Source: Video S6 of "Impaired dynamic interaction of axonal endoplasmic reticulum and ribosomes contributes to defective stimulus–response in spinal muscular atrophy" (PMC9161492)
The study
The authors culture motoneurons from the spinal cords of E13.5 mouse embryos and examine ER, actin and ribosomes in axonal growth cones, comparing Smn-deficient cells (Smn−/−;SMN2tgtg, a type I SMA model) with Smn+/+;SMN2tgtg controls.

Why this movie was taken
To follow ER and actin together in growth cone filopodia. This cell is Smn−/−;SMN2tgtg; a separate movie shows a control cell. Lentiviral mCherry-KDEL (mCherry-ER) marks the ER, and SiR-Actin, a live dye, marks F-actin. The frames show cyan and red; the text does not say which colour is which marker. Cells were cultured for 6 days and filmed at 37 °C in Tyrode's solution with 5 ng/ml BDNF, by epifluorescence with a 60× objective. One panel; the printed clock runs from 0 to 299 sec. The stated interval is 2 s, but the file has 183 frames, so the exact frame spacing is unsure. No scale is given.

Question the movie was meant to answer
How do ER and actin move in the growth cone filopodia of this cell, and do they move together?

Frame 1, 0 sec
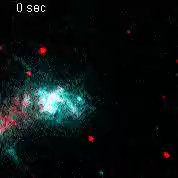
This is the tip of a motoneuron axon, where F-actin and ER meet in the growth cone. In growth cones generally, actin polymerises at the front of filopodia and lamellipodia and flows rearward, while myosin pulls on it. ER tubules enter from the axon mainly along microtubules, and some reach into the actin-rich periphery, where ER can supply calcium, lipids and membrane proteins. The movie asks whether ER still extends and retracts with filopodial actin when Smn is deficient; Smn is known from other work to bind profilin and to support β-actin mRNA localisation in growth cones (PMC4148024).

The marker assignment is not given. I read the signal filling the terminal as SiR-Actin and the one dominating the axon shaft as mCherry-ER; in this study's movies of mCherry-ER alone, ER likewise runs continuously from the axon into the cone. On that reading, ER does not stop behind the dense actin core. It is brightest inside the core and continues as a thin curved streak along an arm toward the distal edge. A small actin focus beside the arm's tip carries only about half as much ER signal for its actin, so spillover alone does not explain the streak. The cone has only short, faint projections, and a thin actin-rich process lies beside the axon with no clear ER inside. Overlap in this blurred epifluorescence view cannot show contact, and one frame cannot show joint movement. The isolated bright spots beyond the cone are probably debris.

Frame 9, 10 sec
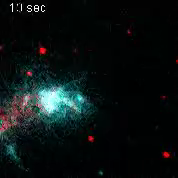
The growth cone keeps its overall architecture over about 13 seconds, but its arm begins to swing, and ER and actin move in it together. The dense core and the small distal focus stay in place, while the outer arm shifts away from the side facing the thin process, by roughly a tenth of its own length. The ER streak and the actin ridge shift by about the same amount in the same direction. Bending of the whole arm would do this, perhaps a microtubule bundle with its ER carried by the surrounding actin, but the force is not visible. The thin process beside the axon persists without measurable growth.

So small a shift does not mean the rest of the actin is idle. In dorsal root ganglion growth cones, lamellipodial actin flows rearward at about 0.08 µm per second (PMC4713067), so 13 seconds would move it only about a micrometre, easily lost in this blurred view. The arm is thus the first place where the two markers can be compared in motion, although it is part of the cone body and not a filopodium. It does not show an Smn-related defect.

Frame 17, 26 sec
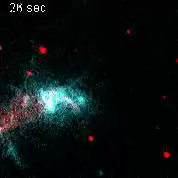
The growth cone remodels inside a nearly fixed outline, and its arm keeps swinging toward the distal focus. The ER streak is visible along the arm throughout, and it moves with the actin ridge. Its signal relative to the actin stays about as high as before, so this is a shift of ER already in the arm and not ER being unmasked or newly entering. The simplest reading is that the arm moves as one structure, with ER and actin held in it together; direct tethering between them is not shown.

The actin-rich core narrows on the side facing the thin process and becomes more wedge-shaped, and ER signal within the core falls slightly with it. Local disassembly, actin flow or a small change in cone height could each produce this. Actin beside the arm gains prominence and the distal focus broadens toward it, but the leading edge does not advance. On the opposite side of the cone, a faint slanting actin projection seen at the start has faded, and a more upright one is just visible by 26 seconds, possibly a filopodium, with no resolvable ER inside. The axonal ER keeps its position, and its grainy flicker reveals no directed transport.

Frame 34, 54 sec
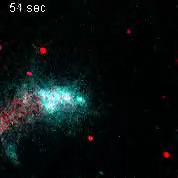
The growth cone's arm completes its swing by about 45 seconds and joins the distal focus, carrying its ER streak with it. Since the start, the outer arm has moved by about a third of its length, and ER and actin positions have followed each other closely all the way. This is real joint movement, though in the cone body and not in a filopodium. The two are not locked, however: ER signal in the outer arm falls by about a fifth while the actin there holds, and ER builds up at the arm's base. ER tubules probably draw back along the arm, although a tilt out of focus could contribute. The gap between arm and core closes, and the front does not advance.

The thin actin-rich process beside the axon shortens by about a fifth and becomes thicker and more curved by about 49 seconds. Partial retraction, with actin gathering in the remaining stub, is the likeliest reading; bending or loss of focus could contribute. Filopodia usually shorten when rearward flow outpaces tip assembly, but flow is not resolved here. Signal in the ER channel within this process is no more than actin-rich, ER-poor parts of the cone show, so ER is not resolved there. The faint projection on the opposite side persists without clear growth.

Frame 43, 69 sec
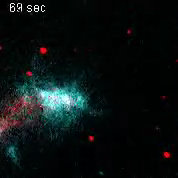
The growth cone draws its ER into a compact focus inside the actin, where the arm joins the core. This focus has grown since about 40 seconds and holds through 69; its gain is larger than that of the actin around it, so ER has probably gathered there and not merely brightened by spillover. ER tubules bunching on a microtubule bundle would fit, but microtubules are not labelled and a change in cone height could contribute.

Actin redistributes at the same time. The dense wedge at the axon-facing end of the core thins, most clearly after about 62 seconds, leaving a band running along the arm, while the fainter skirt beside it becomes slightly fuller. The distal focus loses its sharp edge and merges with this band. Loosening of the dense network, with some actin spreading into the skirt, would fit. Toward 69 seconds the band and the ER focus both begin to shift toward the side facing the stub. The front gains no clear ground.

A faint, short projection becomes easier to see at the distal edge from about 62 seconds and is still there at 69, either a new filopodium or an existing one coming into focus; no ER is resolved within it. The stub beside the axon does not regrow, so its earlier shortening was not a brief fluctuation.

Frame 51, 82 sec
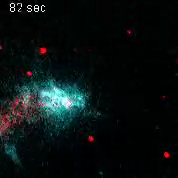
The growth cone shifts its actin band and the ER focus within it together, toward the side facing the stub. The band, which lay along the arm, becomes more oblique by 80 to 82 seconds, and its densest point, now nearer the distal side, is also where the ER signal peaks. The ER focus persists from the last interval, so this is ER already in the cone changing position with the actin around it. Local contraction on one side with assembly on the other could carry both, as could a tilt of the cone; the joint shift does not show which of them drives the other.

Two thin projections change modestly. The faint distal projection is now continuous with the cone and tapers to a point, which strengthens the filopodium reading, though its tip makes no steady advance. The stub beside the axon becomes narrower and slightly longer from about 80 seconds, probably by partial re-extension or unbending, so its earlier shortening looks reversible. ER is not resolved in either projection, so the joint movement remains confined to the cone body.

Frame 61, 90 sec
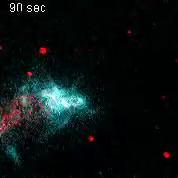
The growth cone keeps rearranging its actin without advancing, and ER remains inside the moving actin instead of fading from it. The actin core loses some breadth on the side facing the stub and forms a tapered band that joins the distal focus more continuously. Local contraction or disassembly could do this, as could a change in cone height. The ER focus stays strong in the densest actin, drifts slightly further toward the stub side with the band, and sends a thin finger along the arm toward the distal focus by the end. The finger's ER signal rises more than the actin it lies in, so ER is probably extending there as the actin bridge fills in, though it ends within the cone's edge.

The distal projection, which tapered to a point at 82 seconds, is shorter and fainter by the end, while the actin at its base broadens. The stub beside the axon loses a little of its tip. Both probably retracted modestly, though at this brightness a loss of focus could look the same. Neither contains resolvable ER, and axonal ER shows no net advance.

The last clock reading, apparently 90, follows 93 and 95, so it is probably 98 seconds.

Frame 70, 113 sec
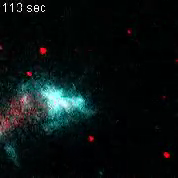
The growth cone strengthens its actin network at the distal edge while its body stays in place, and ER spreads furthest along the arm in the same interval. For a given amount of actin, the arm's ER signal rises about a tenth from 98 seconds and is now as high as at the start of the movie, forming a finger that points toward the distal focus. Extension of ER along the strengthened arm is the likeliest reading, since actin spillover would not change that proportion; more of the arm lying in focus could contribute.

The distal projection, short and faint at the last time point, is distinct again by about 102 seconds, and by 113 it is a broader, tapered wedge joined to the cone. Renewed filament assembly at its base is likely, but its tip gains little ground. The stub beside the axon also regains some tip toward the end, so the apparent retraction of both was brief at most. The skirt becomes fuller toward the axon, probably by local spreading.

ER follows the actin as far as the arm but is not resolved in the distal wedge or the stub. Coupling in the cone body, which is now plausible, therefore does not visibly extend into the projections.

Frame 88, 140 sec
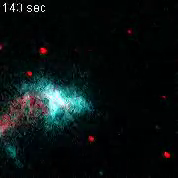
The growth cone now pulls its ER back along the arm while the actin there largely stays. The ER finger that reached toward the distal focus is still there at about 128 seconds, then fades by the end of the interval: ER signal for a given amount of actin falls by about a fifth. ER therefore extends and withdraws on its own schedule, not simply with actin density. Withdrawal with a shortening microtubule would fit, as would the finger leaving focus.

Behind the core, the axonal ER becomes more continuous and about a tenth brighter, while the actin there does not thin, so unmasking is an unlikely explanation. ER may be spreading in the neck, perhaps including some drawn back from the arm. The core itself remains rich in both markers, so ER does not stop at its rear edge.

Farther forward, the distal wedge becomes broader and blunter and its faint tip draws in slightly, consistent with local disassembly or rearward flow, or with a change in cone height. The core stays dense with a steeper rear margin. The stub beside the axon keeps a faint, thin tip without clear growth, and ER is still unresolved in both projections.

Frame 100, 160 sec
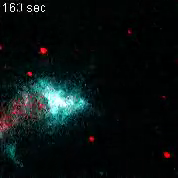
The growth cone gathers its actin into a more compact triangle, while its ER distribution changes little. ER runs from the axonal neck into the core, where it is brightest; the neck looks separate mainly because little actin overlaps it. In the outer arm, ER stays at the lower level reached after its withdrawal, although the actin there remains dense. This supports a real retreat of ER and not a flicker. ER behind the core is slightly fainter and grainier by the end, too small a change to read as movement.

Actin thins along the fringe away from the stub and stays dense in the ridge and core, while the blunt distal wedge narrows to a point without gaining ground. Local disassembly or contraction of the looser network would fit, as would a change in cone height. The stub beside the axon keeps its thin tip, and no ER is resolved in either projection. In this interval the actin changes shape around ER that is nearly still, so the two need not move together at every moment.

The blurred last digits fit 143 and 163 seconds better than 140 and 160.

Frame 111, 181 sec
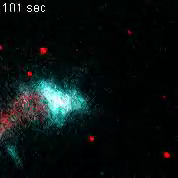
The growth cone fills in actin on the side of the core facing the stub, while ER draws back further from the outer arm. From about 169 seconds the actin skirt there becomes denser, and by 181 seconds it forms a short, pointed lobe. Local assembly or spreading of actin from the core would fit, as would a change in cone height. The distal wedge, pointed at the last time point, ends blunter without advancing.

ER in the outer arm falls by about a sixth for the same amount of actin, while ER behind the core becomes about a tenth brighter. Retrieval of ER from the arm toward the neck could link the two, though I cannot follow individual tubules, and focus could contribute. ER stays bright inside the dense actin of the core, so that network does not exclude it. Within the neck, a small focus that has held both actin and ER since the start begins to dim in both markers, as if it were dispersing or leaving focus.

No ER is resolved in the new lobe. The stub beside the axon slims and straightens, again without resolvable ER, so peripheral actin grows here without visible ER following.

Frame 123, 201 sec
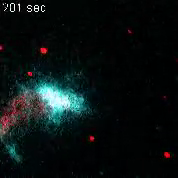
The growth cone draws its actin into a denser band along the core, and ER concentrates in that band while staying low in the outer arm. ER signal in the band rises by about a tenth with actin there nearly unchanged, so ER is condensing into the core and not spreading toward the distal edge. Contraction of the cone's centre could pull ER and actin in together. Behind it, the small neck focus keeps fading in both markers.

The lobe formed by 181 seconds on the side facing the stub proves unstable. It loses its point and thins by about 191 seconds, then persists as a weaker, blunter tuft. Local disassembly, or contraction of its filaments into the core, would fit, as would a change in cone height. The distal wedge tapers at first and ends fuller and rounder without gaining ground. The stub beside the axon keeps its length and looks more bent from about 194 seconds.

ER remains unresolved in the lobe, wedge and stub, so these peripheral actin changes have no visible ER counterpart even though the core's ER and actin condense in the same place.

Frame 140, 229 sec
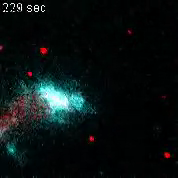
The growth cone separates its actin into two dense regions, the core and a distal patch, and keeps ER in the core only. From about 219 seconds a thinner gap appears between them, and it is clear by 229, while the core condenses into a narrower band. Local disassembly in the gap, or contraction of each network, would fit; so would uneven changes in cone height. ER signal stays high in the core, low in the outer arm and no higher in the distal patch than its actin could account for. ER that earlier reached along the arm is therefore still withdrawn, although actin persists beyond it.

A fine projection extends from the distal edge by about 210 seconds, is most distinct near 215 to 219 and then weakens, as expected of a briefly growing filopodium, though focus could contribute. The stub beside the axon gathers actin near its base, which brightens from about 210 seconds, while its outer part becomes a faint, diffuse tail. It probably condensed toward its base, unless its tip left focus.

ER in the neck is slightly dimmer and grainier by the end, without advancing. No ER is resolved in the fine projection or stub, so filopodial actin again changes without visible ER following.

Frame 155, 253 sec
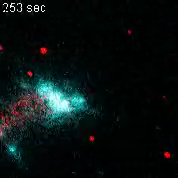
The growth cone shifts its densest actin toward the distal, stub-facing end of the core, and the core's ER shifts with it. From about 235 seconds both markers move the same way and by a similar small amount, so ER and actin in the core are again moving together. Contraction toward that end, or assembly there with loss at the axon-facing end, could carry both; a tilt of the cone could also look like this. The skirt spreads into a looser, fainter fringe, and the distal patch stays separate without gaining ground.

From about 245 seconds, the fine distal projection reaches slightly farther out than before, though very faintly, suggesting a filopodium extending again. The stub beside the axon regains a tapered outer part by 253 while its base keeps gaining actin, so the condensation at 229 seconds was followed by renewed extension, or its tip had only left focus.

In the neck, ER forms an uneven mesh and at the end arches around a centre about a fifth dimmer than its surroundings. Such gaps are common in ER networks and may simply mark an organelle or a space between tubules. With no ER resolved in either projection, the renewed filopodial actin again has no visible ER partner.

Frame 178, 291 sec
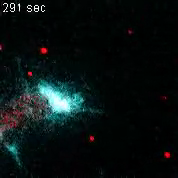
The growth cone sharpens its thin actin-rich projections while its front stays put and its core draws ER and actin together. The fine distal projection becomes a continuous line by about 265 to 273 seconds, and the stub beside the axon grows a longer, straighter tail by 285 to 291, with base actin roughly two fifths above its level near 200 seconds. A third faint projection, rising from the opposite, axon-facing side, strengthens from about 266 seconds and persists. These are probably filopodia elongating or bundling more actin, though better focus could contribute.

Meanwhile the core condenses into a smoother, narrower band as the distal patch dims. Core ER brightens slightly and continues to shift toward the stub-facing side in step with the actin, consistent with contraction gathering both. In the neck, a small actin focus appears from about 265 seconds where the ER arch had its dim centre, and the arch is then no longer distinct; signal behind the core is slightly weaker. An organelle-linked actin patch is one possibility, but its nature is unknown.

None of the three projections contains ER signal beyond what actin spillover could give, so their actin again extends without visible ER following.

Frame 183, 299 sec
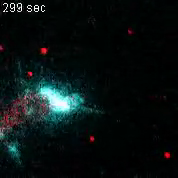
The growth cone ends the movie with ER running from the neck into the actin core, where it remains brightest. Over these last seconds neither marker shifts clearly. ER behind the core only flickers around a steady level, which fits noise, and the small actin focus in the neck persists without a distinct ER arch around it.

The distal filopodium keeps its length, though by 299 its base leaves the cone at a steeper slant, perhaps because actin at its root shifted. The stub beside the axon becomes slightly shorter and more diffuse from about 294 seconds and the axon-facing projection breaks into faint haze, through slight actin loss or defocus.

Across the roughly 300 seconds, ER and actin moved together in the cone body, first in the swinging arm and later in the core, but ER also withdrew from the arm while actin stayed. Filopodial actin extended and shortened repeatedly without resolvable ER following. That could reflect impaired ER entry with Smn deficiency, but dim ER could be missed, the marker assignment is inferred, and one cell cannot decide it.

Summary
A growth cone normally turns over actin continuously: filaments assemble at the front, flow rearward and are pulled by myosin. ER tubules enter from the axon, mainly along microtubules. The background does not assign the markers; I read the signal filling the cone as SiR-Actin and the one dominating the axon as mCherry-ER. On that reading, this Smn-deficient cone kept remodelling without advancing. ER ran from the axon into the actin core, where it was brightest. From 0 to about 45 seconds an arm of the cone swung by about a third of its length with its ER streak and actin together. ER then gathered at the arm's base, spread along the arm again by 113–128 seconds, and withdrew from it by about 190 while actin there stayed dense. The core condensed into an oblique band that held both markers, with a separate distal actin patch from about 229. A lobe facing the stub formed by 181 seconds and weakened by about 191. The process beside the axon shortened by about a fifth around 30–49 seconds, then recovered, and its base gained actin after about 210. A distal projection came and went, then became a continuous thin line by about 265–273 seconds. Axonal ER dimmed by roughly a quarter to a third over the movie, while core ER ended near its starting level.

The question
The movie answers this partly. In the cone body, ER and actin do move together: most clearly in the arm at 0–45 seconds, and again in the core at about 60–90 and 235–290. The coupling is loose, because ER later left the arm without its actin. In the filopodia, actin moves but ER is not resolved: the process beside the axon shortens and recovers between 30 and 90 seconds, and the distal filopodium is clear at 273–299, both with no more ER-channel signal than actin-rich, ER-poor parts of the cone. In the control movie, a process of similar actin brightness carries two to four times that signal and ER is plainly visible in it, although that axon is also about twice as bright. Thin, dim ER could still escape epifluorescence, several apparent length changes could be focus shifts, and one cell per genotype cannot attribute the difference to Smn loss.

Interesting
First, ER leaves the arm between about 130 and 190 seconds while actin stays: its signal for a given amount of actin falls by about a third. ER may retreat with microtubules or lose a tether to actin, or the tubule may leave focus. I am fairly sure of the change, unsure of the cause. Imaging microtubules, ER and actin together at higher resolution, then perturbing each, would test this.

Second, the filopodia here look poor in ER beside the control. Yet in this study's ER-only movie of another Smn-deficient cone, ER fills a projection at about 9–10.5 minutes, so Smn deficiency does not abolish ER entry. It might make entry rarer. I have moderate confidence in the contrast between these two cells and low confidence in a genotype effect; blinded counts over many cells, with a volume marker to correct for filopodium thickness, would test it.

Third, actin condenses and filopodia extend, yet the front does not advance. Weak adhesive coupling or a paused cone could explain this, as could the dye: actin probes based on natural products can alter actin dynamics (PMC12684325). I am confident of the stall only for these 300 seconds. Actin speckle tracking, adhesion markers and a different actin probe in both genotypes would test it.

